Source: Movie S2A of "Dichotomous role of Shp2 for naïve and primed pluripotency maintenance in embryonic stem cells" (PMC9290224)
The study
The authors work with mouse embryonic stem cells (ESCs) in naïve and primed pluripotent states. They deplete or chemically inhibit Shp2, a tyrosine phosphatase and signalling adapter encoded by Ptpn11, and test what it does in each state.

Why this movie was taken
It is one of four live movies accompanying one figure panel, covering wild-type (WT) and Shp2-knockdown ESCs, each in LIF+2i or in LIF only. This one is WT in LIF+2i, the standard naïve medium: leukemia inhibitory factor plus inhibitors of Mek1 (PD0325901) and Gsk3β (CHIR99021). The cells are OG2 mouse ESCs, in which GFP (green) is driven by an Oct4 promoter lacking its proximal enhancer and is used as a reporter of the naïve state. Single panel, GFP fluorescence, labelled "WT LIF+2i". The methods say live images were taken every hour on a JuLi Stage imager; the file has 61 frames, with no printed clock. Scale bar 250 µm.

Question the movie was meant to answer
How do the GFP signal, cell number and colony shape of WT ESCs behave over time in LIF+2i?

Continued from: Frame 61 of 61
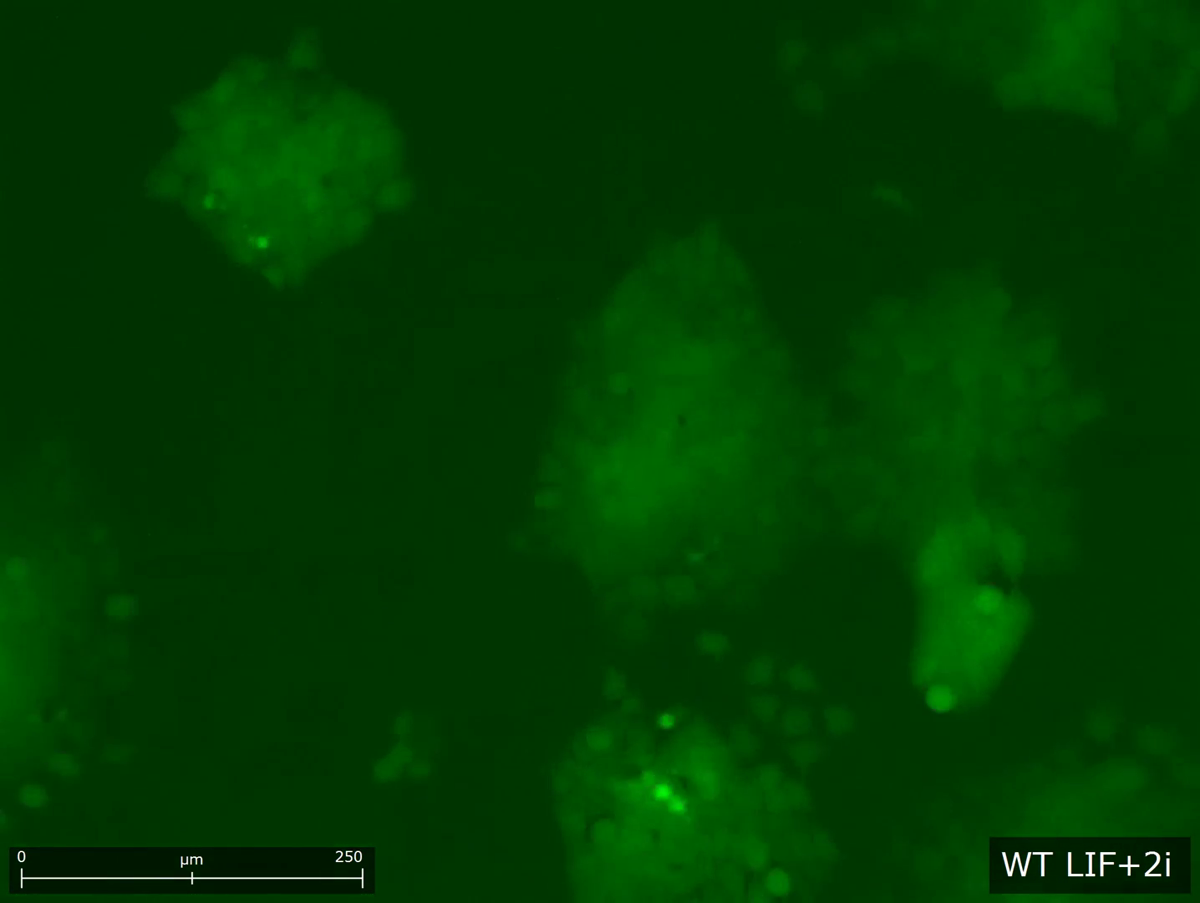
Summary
LIF activates Stat3 while 2i blocks Mek–Erk signalling and Gsk3β; from other work, this sustains the naïve network and lets ESCs self-renew. At 0 h, about eight sparse, GFP-positive units, mostly 25–40 µm across, had formed no colonies. By about 10 h, some had broadened as cohesive clumps and others as irregular, thin patches. From about 16 h, clumps showed cell-sized round bodies and enlarged, probably by division plus flattening; the first touching pair of equal bodies appeared then. At about 27 h the background jumped and then faded slowly, as in companion wells, probably because the medium was changed. Between about 30 and 60 h, colonies repeatedly loosened into rounded cells and re-sealed, probably through mitotic rounding and restored cadherin adhesion. The upper-left colony did so every 12–14 h. The clearest division came at about 43 h, when a lone cell became two touching bodies that separated and spread; another pair formed on the brightest colony's flank in the last hours. Clusters of tiny, intense specks in several late colonies probably mark apoptosis. By 60 h, the central colony measured roughly 215 by 300 µm and met its neighbour. GFP persisted in every colony.

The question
The movie answers this partly. WT ESCs retain GFP for 60 h, and no colony goes dark (frames 1, 17, 43, 61), consistent with a maintained naïve state. After background subtraction, total GFP in the central, upper-left and lower colonies rises at least tenfold from frame 11 to 61, so the reporter is made as fast as cells are added, not merely diluted. Expression per cell is unresolved, because thickness varies and stable GFP could hide recent silencing. Cell number almost certainly rises, since small clumps become broad colonies with many resolvable cells and several cells can be seen dividing (frames 16, 41–42, 44–49, 59–60), but cells inside colonies cannot be counted. Doubling of total GFP about every 12–13 h in the upper-left and central colonies fits the 12–14 h doubling reported for serum-grown ESCs (PMC5658514). Colony shape is mixed: some colonies stay compact for long periods, while others become broad, irregular and loose-edged, so uniform domes are not seen. Effects of Shp2 or 2i need the companion movies.

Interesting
First, units grow unequally. The small lower-left unit only reaches about 50 µm, although at least one of its cells rounds up (frame 43), while the central one exceeds 200 µm. The difference is clear; its cause is not. Slow cycling, cell death or emigration could explain it. Nuclear-reporter tracking with a Fucci cell-cycle reporter and a caspase reporter would separate these.

Second, the brightest colony stays compact and expands least among the main colonies: from frame 27 to 61 its area grows about 1.6-fold, against about fivefold for the upper-left colony. Its total GFP stops rising after about frame 47, when the apoptosis-like specks appear, so cell loss may offset division there. Thickness probably accounts for much of its brightness, but adhesion or naïve-gene expression could also differ. I am confident of the plateau, less so of its cause. Confocal volume measurements, with a caspase reporter and E-cadherin and Nanog or Klf4 staining, would test it.

Third, loosening comes in bursts. In the upper-left colony they start near frames 16, 30, 42 and 54, and the topmost and right-hand groups show bright rounded cells at several of the same times. Related cells dividing nearly together would explain the interval. The medium change two hours before the second burst could have contributed to that one, and blebbing or contractile changes remain possible. I am confident of the bursts, moderately so of the cause. Imaging H2B and E-cadherin every few minutes, with and without ROCK inhibition, would distinguish these.

